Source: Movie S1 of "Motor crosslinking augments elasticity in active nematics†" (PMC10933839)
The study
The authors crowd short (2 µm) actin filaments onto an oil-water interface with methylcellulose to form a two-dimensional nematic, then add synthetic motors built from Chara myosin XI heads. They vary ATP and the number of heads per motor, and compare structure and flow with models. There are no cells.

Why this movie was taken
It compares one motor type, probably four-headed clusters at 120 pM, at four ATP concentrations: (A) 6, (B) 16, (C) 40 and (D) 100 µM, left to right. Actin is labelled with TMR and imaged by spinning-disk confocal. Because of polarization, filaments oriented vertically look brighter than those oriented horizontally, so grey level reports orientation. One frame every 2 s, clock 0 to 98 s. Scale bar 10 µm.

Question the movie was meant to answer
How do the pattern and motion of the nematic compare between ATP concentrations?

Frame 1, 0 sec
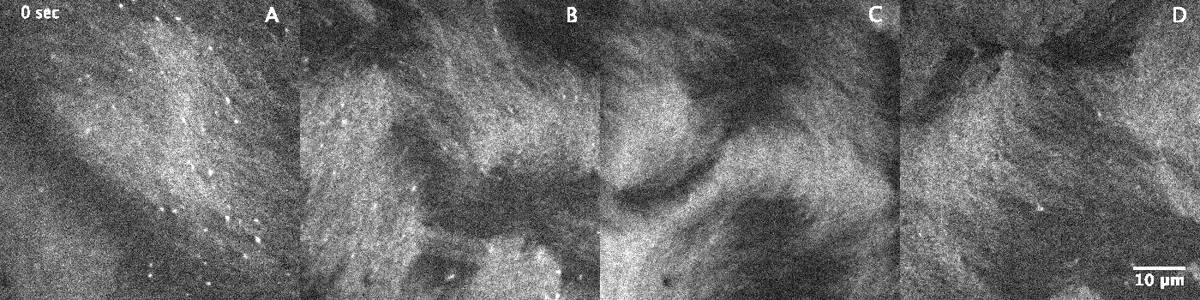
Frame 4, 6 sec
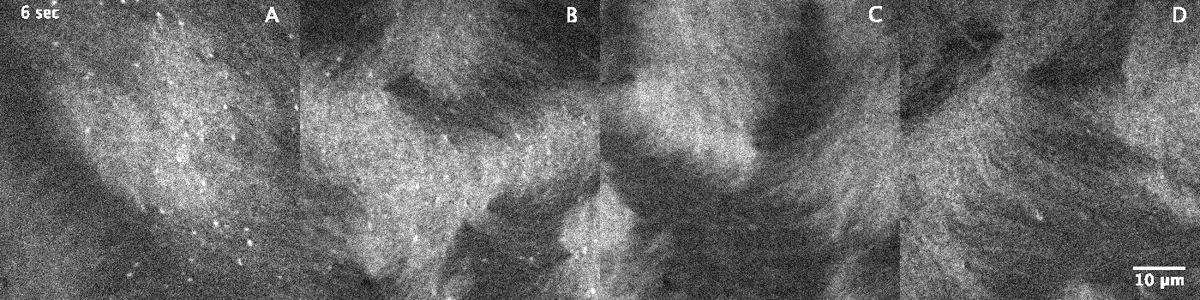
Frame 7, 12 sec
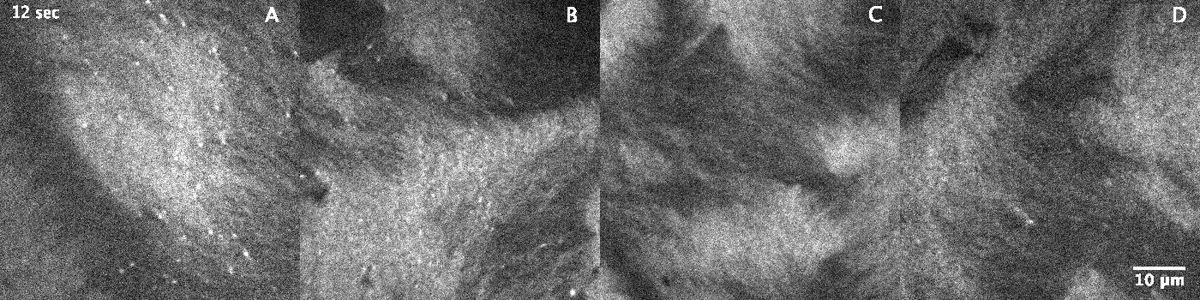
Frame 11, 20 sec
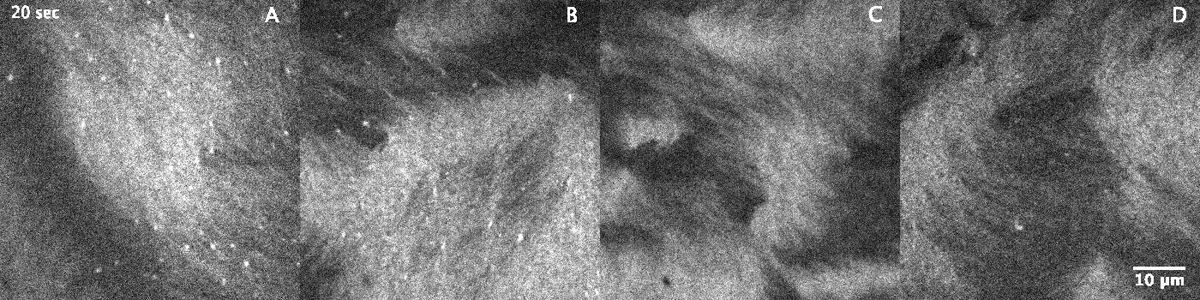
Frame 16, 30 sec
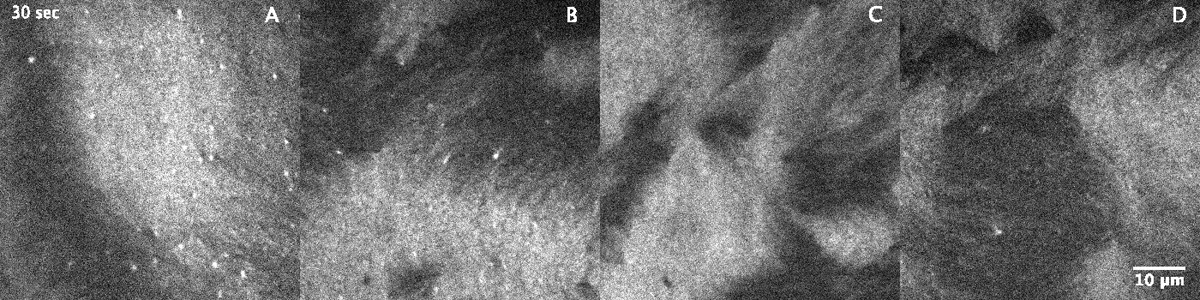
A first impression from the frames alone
At 100 µM ATP the nematic is strongly distorted but slow, so texture size and speed are uncoupled. Frames: the 100 µM layer has sharp orientation boundaries, cusps and narrow bands, as the 16-40 µM layers do, yet its boundaries mostly advance at 1 µm/s or less and its pattern stays recognizable for about 10 s. The 6 µM layer is also slow but varies gradually. Established: in simple active-nematic scaling, stronger activity shortens the texture and speeds the flow together, at fixed elasticity and viscosity. Inference: at least two parameters must change with ATP. Heads that detach quickly could lower elasticity (less crosslinking) along with drive, giving small features with weak flow. Alternatively, the distortion may be left over from an earlier, faster phase or from layer preparation.

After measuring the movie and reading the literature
Slow but finely patterned filaments at high fuel
In one recorded field, an actin layer at 100 µM ATP moves about ten times slower than at 40 µM although its pattern is about as fine; the source paper already plots this and attributes it to motors that crosslink filaments less.

What could not be tested comes first: elasticity, drive and viscosity are not measurable from these movies, there is one field per ATP concentration, and the time before recording is unseen. Cause is therefore inferred.

An actin nematic whose motors only push harder should become finer and faster together. In this field the 100 µM ATP layer breaks that link. Grey level reports filament orientation; its correlation length is 10.4 µm at both 40 and 100 µM, against at least 15 µm at 6 µM. The 100 µM pattern keeps its memory for about 36 s against 4 s at 40 µM, about 11 times longer. Window matching gives 0.4 µm/s at 100 µM, like 6 µM; the 40 µM value is at the method's limit, and boundary motion gives a smaller contrast, about 3.6-fold. The 100 µM layer does not steadily coarsen, though one speed measure is slightly lower after 60 s. Only three of its snapshots are independent.

One of two other movies agrees in part: trimers at 100 µM are finest and slow, with aggregates as a caveat. The octamer movie is not a clean test.

The source paper already reports this. Its text and Fig. 2 give falling vortex length and a speed that peaks and then drops for this series; Fig. S4 shows steady slow flow; Fig. S8 shows slow trimers. Peaks fall at 40, 50 and 75 µM in three of three tetramer series, although the 60 pM series is nearly flat. The explanation matches the reader's first alternative: heads detach sooner, motors crosslink less, elasticity falls. In trimers at 100 µM, filamin coarsens the texture and speeds the flow, close to the test the reader proposed.

A quantitative gap remains. The authors concede that the model varies too little. My inversion of values read from Fig. 2 implies that both elasticity and drive, relative to viscosity, fall between 40 and 100 µM, by about 11-fold and 5-fold, while their simulated strain rate still rises. This comes from one series. It does not show identical texture: both published flow lengths fall over the same step, contrary to my grey-level and PIV lengths. No regeneration system was found in the Methods passages, so run-down is open.

Verdict: a real observation, rightly suspected to need two changing parameters, but published and explained in the source. Low interest.

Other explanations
1. Drive falls together with elasticity, because weakly attached motors transmit little strain. For: the inversion. Against: simulated strain rate still rises at 100 µM, though correlated binding is neglected. Untested directly. About 45%, overlapping with the best explanation.

2. Higher drag or a layer difference. For: C and D textures are indistinguishable in my measure, as uniform slowing would give. Against: same-day series; the 120 pM independent preparation also drops; flow-based lengths do change. About 15%.

3. Remnant of a faster phase, ATP run-down or ageing. For: no regeneration system found in the Methods passages; PIV in D slightly lower after 60 s. Against: steady published speed, no steady coarsening. The time before recording is unseen. About 15%.

4. Measurement artefact. Aliasing affects C's absolute speed, but the contrast is in decorrelation and visible by eye. Below 3%.

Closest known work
PMC10933839 (source, opened) is the nearest: same series, same result, same main explanation. PMC10491317 (its preprint, opened by passage): the same result and the same admission of too small a model variation. PMC9617906 (opened by passage): kinesin-microtubule 3D gels where motors both drive and crosslink and ATP softens the network; different filament and geometry, and no slow-but-fine state seen in the passages read. PMC5601458: listing only, context. Lemma 2019 was not found in the search. Left as new: only the back-calculation of K/eta and alpha/eta, an inference from published points.

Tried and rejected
TV-L1 flow underestimates the fast panel, 1.1 against about 3 µm/s. PIV in C, S2B and S2C is near the decoy floor; for S2C it (about 3 µm/s) contradicts the published 0.8 µm/s, so I discard mine. Structure-tensor director length is 3-5 µm in B, C and D and noise-limited (r with grey level 0.17-0.38). My PIV velocity correlation in D has a long tail (0.25 near 28 µm) and is not shorter than in C, contrary to Fig. S3; possible drift, unresolved. Steady coarsening in D not seen. The slow-motion claim as a headline was dropped after Fig. S3. Defects were not counted.

